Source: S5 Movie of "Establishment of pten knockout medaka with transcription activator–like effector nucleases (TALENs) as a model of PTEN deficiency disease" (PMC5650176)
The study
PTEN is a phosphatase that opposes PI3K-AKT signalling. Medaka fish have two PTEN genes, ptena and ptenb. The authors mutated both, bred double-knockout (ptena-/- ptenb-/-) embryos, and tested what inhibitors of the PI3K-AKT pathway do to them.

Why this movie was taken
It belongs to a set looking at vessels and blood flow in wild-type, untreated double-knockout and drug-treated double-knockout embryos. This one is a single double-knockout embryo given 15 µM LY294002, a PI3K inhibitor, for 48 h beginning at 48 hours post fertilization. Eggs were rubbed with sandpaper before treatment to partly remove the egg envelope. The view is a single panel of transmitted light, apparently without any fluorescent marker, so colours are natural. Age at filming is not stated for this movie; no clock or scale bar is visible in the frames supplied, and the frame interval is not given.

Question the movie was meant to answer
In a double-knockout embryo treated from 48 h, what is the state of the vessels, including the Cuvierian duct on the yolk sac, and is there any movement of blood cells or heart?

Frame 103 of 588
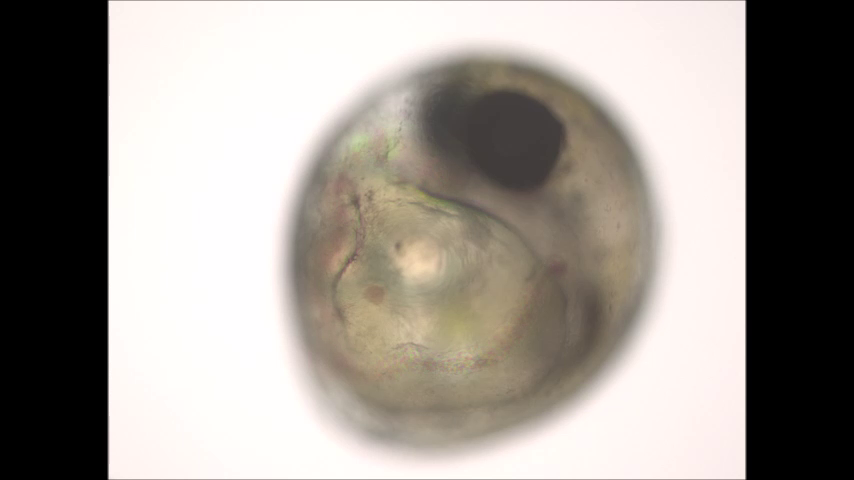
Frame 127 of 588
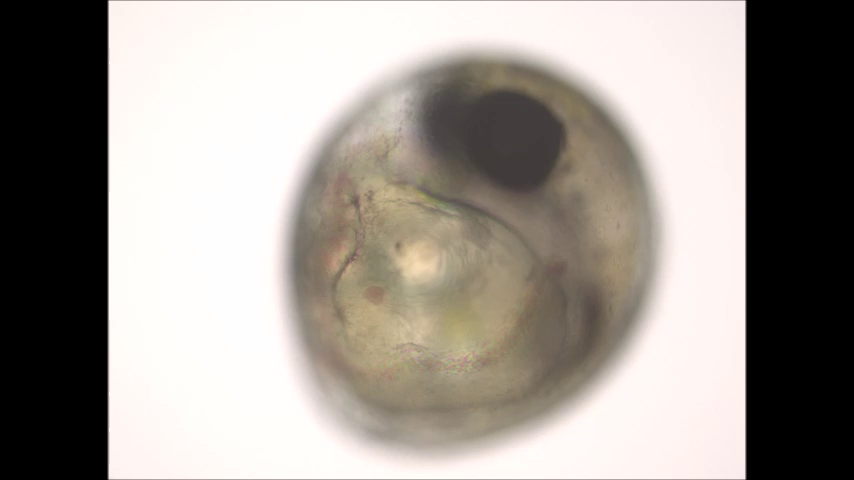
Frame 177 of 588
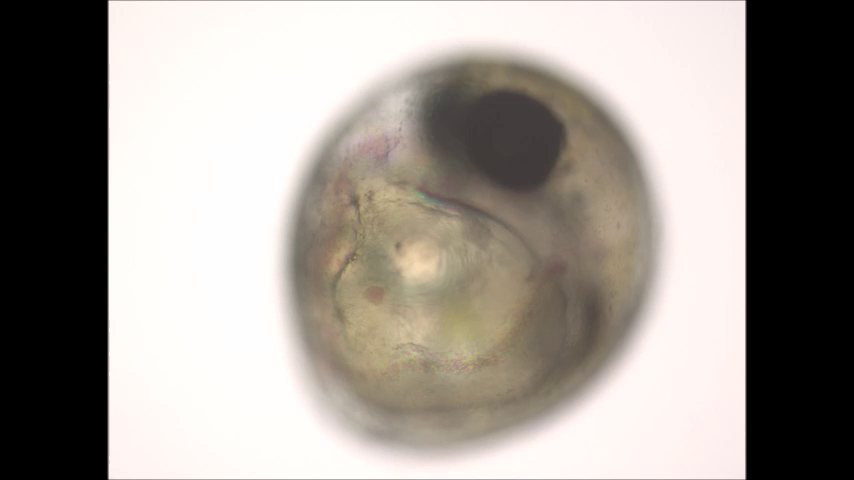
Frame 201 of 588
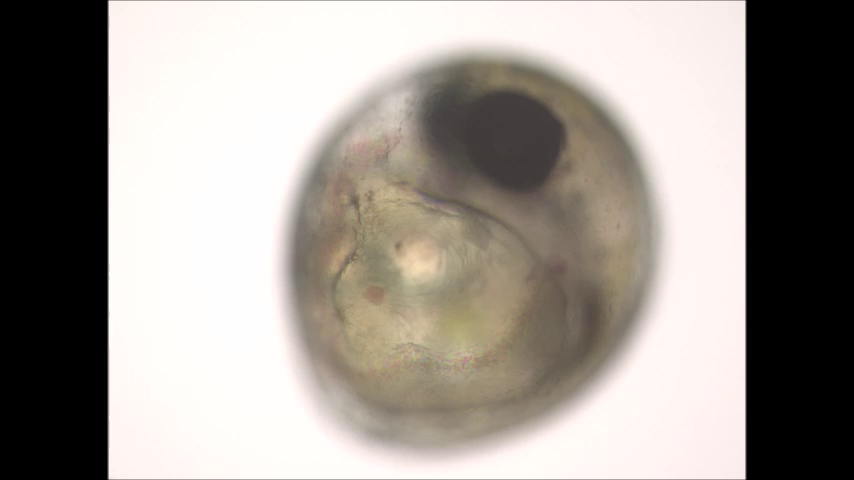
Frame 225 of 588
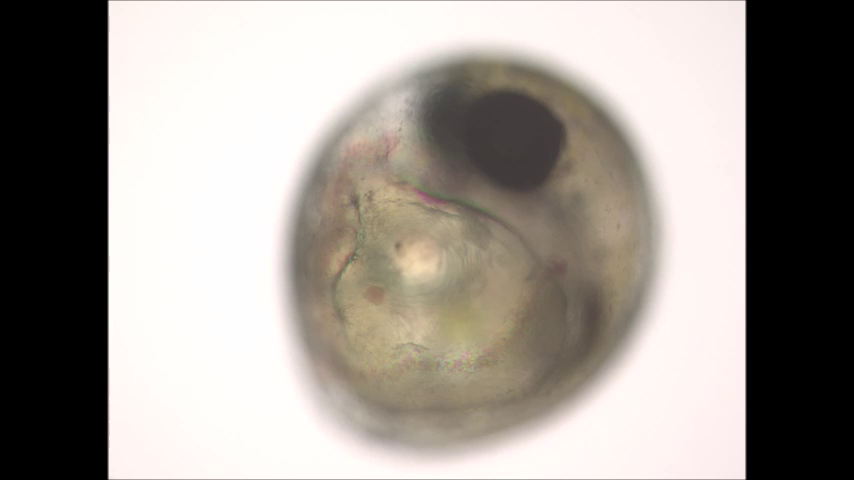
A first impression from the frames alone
Two heart parts may pale one after the other, suggesting separate chambers and a possible way to choose the true beat period. Seen: the tissue in front of the head takes its pale tint around frames 103-115, 262-295 and 421-442. The tissue directly beneath the eye takes a similar tint later, around 127-148, 297-311 and 458-474, when the front tissue is losing it. The lag is about a quarter of the recorded cycle and repeats three times. Inference: two chambers, or one chamber and tissue it displaces, work at different phases, as inflow and outflow chambers with a conduction delay would. The slow cycle is a strobe effect. A beat of about 21 frames would replay the sequence forward, while about 13 frames would replay it backward. If the front tissue is the venous side, as expected in medaka where the inflow end lies toward the front of the head, the seen order favours about 21 frames. The notes left both the chamber identity and the beat period open.

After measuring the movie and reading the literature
Two heart areas pulse out of step
In one drug-treated mutant fish embryo, two neighbouring areas of the beating heart region pale at different moments of each beat, but the slow colour camera cannot tell which goes first or how fast the heart beats.

In this one treated double-knockout embryo, two areas of the heart region pulse out of step. The camera refreshes one colour at a time (red, blue, green) about every 8.1 file frames, so anything that changes takes on false tints. The slow recorded cycle of about 160 frames is a strobe effect of a beat of 21.1 or 13.1 file frames.

On the 21-frame reading, tissue in front of the head is brightest at about 0.83 of the cycle and tissue under the eye at 0.10-0.14 of the next. The lag is 0.27-0.31 cycle in 3 of 3 colours and 0.28-0.29 in 3 of 3 thirds of the movie, with yolk and eye controls near flat. The observation therefore stands, with one correction: the front tissue has its own phase spread, and other front patches give lags from 0.14 to 0.41.

Chamber identity is untested, because there is no marker. A test of passive displacement now favours real brightness change under the eye (R2 0.80 against 0.56), as in both wild-type chambers, while the visibly moving yolk edge goes the other way (0.38 against 0.55). The colour ratio also resembles blood. Three points go against this: the brightness model has one extra term, displacement explains part of the signal, and the wedge pulses almost with the yolk edge. I infer two blood-bearing parts, probably atrium and ventricle, at about 65%.

The proposed choice of beat period fails on this movie. Both periods fit with the same residual, and a simulated lag changes sign between them. Order would settle it only if the inflow side were known. The vein darkens as the front pales, but its signal is not clearly blood-like. Assuming real-time playback, the rates are 85 or 137 beats per minute, and published values cover or bracket both. Wild type fits better at its fast option, a mild hint against 21 frames.

A clear two-patch pattern repeats in 1 of 5 other movies, the wild type. Rapamycin S10 is consistent but not resolved; S8 and untreated S3 look edge-like; S4 shows nothing at the tested rate. No drug or mutation effect can be claimed.

The paper reports ducts and flow; Figs 5-7 and S3-S6 show no heart rate or chamber timing. Sequential chamber beating is established, and PMC7005164 is the nearest method. What remains is an ordinary phenomenon in one unreported case, and a warning that these films should not be used to read heart order or rate. Filming at 30 or more true frames per second would decide it.

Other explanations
1) One chamber in front, with tissue under the eye passively displaced. For: phase close to the yolk edge, displacement R2 0.56. Against: brightness model fits better (0.80), blood-like colour ratio. A mixture is possible. About 30%.
2) Pure colour-fringe or codec artefact. Against: same lag in each colour separately and each third; controls near flat. Under 5%. The visible tints themselves are a camera effect.
3) Order and period. 21.1 frames (front first) and 13.1 frames (wedge first) fit with identical residuals, and a simulated +0.28 lag returns as -0.28 if the true period is 13.1. About 50% each. Assuming real-time playback at 30 frames/s (not checked), these are 85 or 137 beats/min; published medaka rates cover or bracket both: 85.5 at 4 dpf and 106 at 7 dpf (PMC11346936), 116 at stage 34, 26 C (PMC3936829), 163 average at 28 C (PMC7005164). Wild type S1 would be 69 or 153, and 153 fits those better, a mild hint against the first reader's 21 frames.
4) Front tissue is the inflow side. For: the yolk vein darkens (about 0.94) close to when the front pales (0.83-0.9). Against: vein colour ratio is low (1.7) and neither model fits it well (0.44 brightness, 0.26 displacement), so it may only be tugged. Undecided.

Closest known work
Nearest: PMC7005164 (passages opened), label-free bright-field medaka heartbeat; atrial and ventricular rates equal in a regular heartbeat. Same: beat detected from brightness in medaka. Differs: properly sampled, no pten mutants, no chamber-specific rates.
PMC11346936 (passages opened): flow through atrioventricular canal and outflow in wild-type medaka, 3-14 dpf.
PMC3936829 (passages opened): medaka heart rate and regurgitation.
PMC7720908 (passages opened): coloured illumination against aliasing in zebrafish heart films; warns that strobed motion cannot be trusted.
PMC3759335 (abstract in search only): Pten-mutant zebrafish and LY294002, vessels.
Left as new: only that one LY294002-treated double-knockout medaka has two heart areas out of phase.

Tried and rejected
Waveform asymmetry as a time arrow: front falls faster than it rises, wedge rises faster than it falls, so they disagree. Wild type as a guide to order: its chambers could not be named with confidence. Published rates: cover or bracket both periods. Fitting both periods: identical residuals. Drug-rescue reading: dropped, because untreated S3 also has beat-rate pixels at more than one phase and S4 gave none. Fig 6C as this embryo: duct course and eye differ, not pursued. Literature on heart orientation in medaka: no passage to rely on.

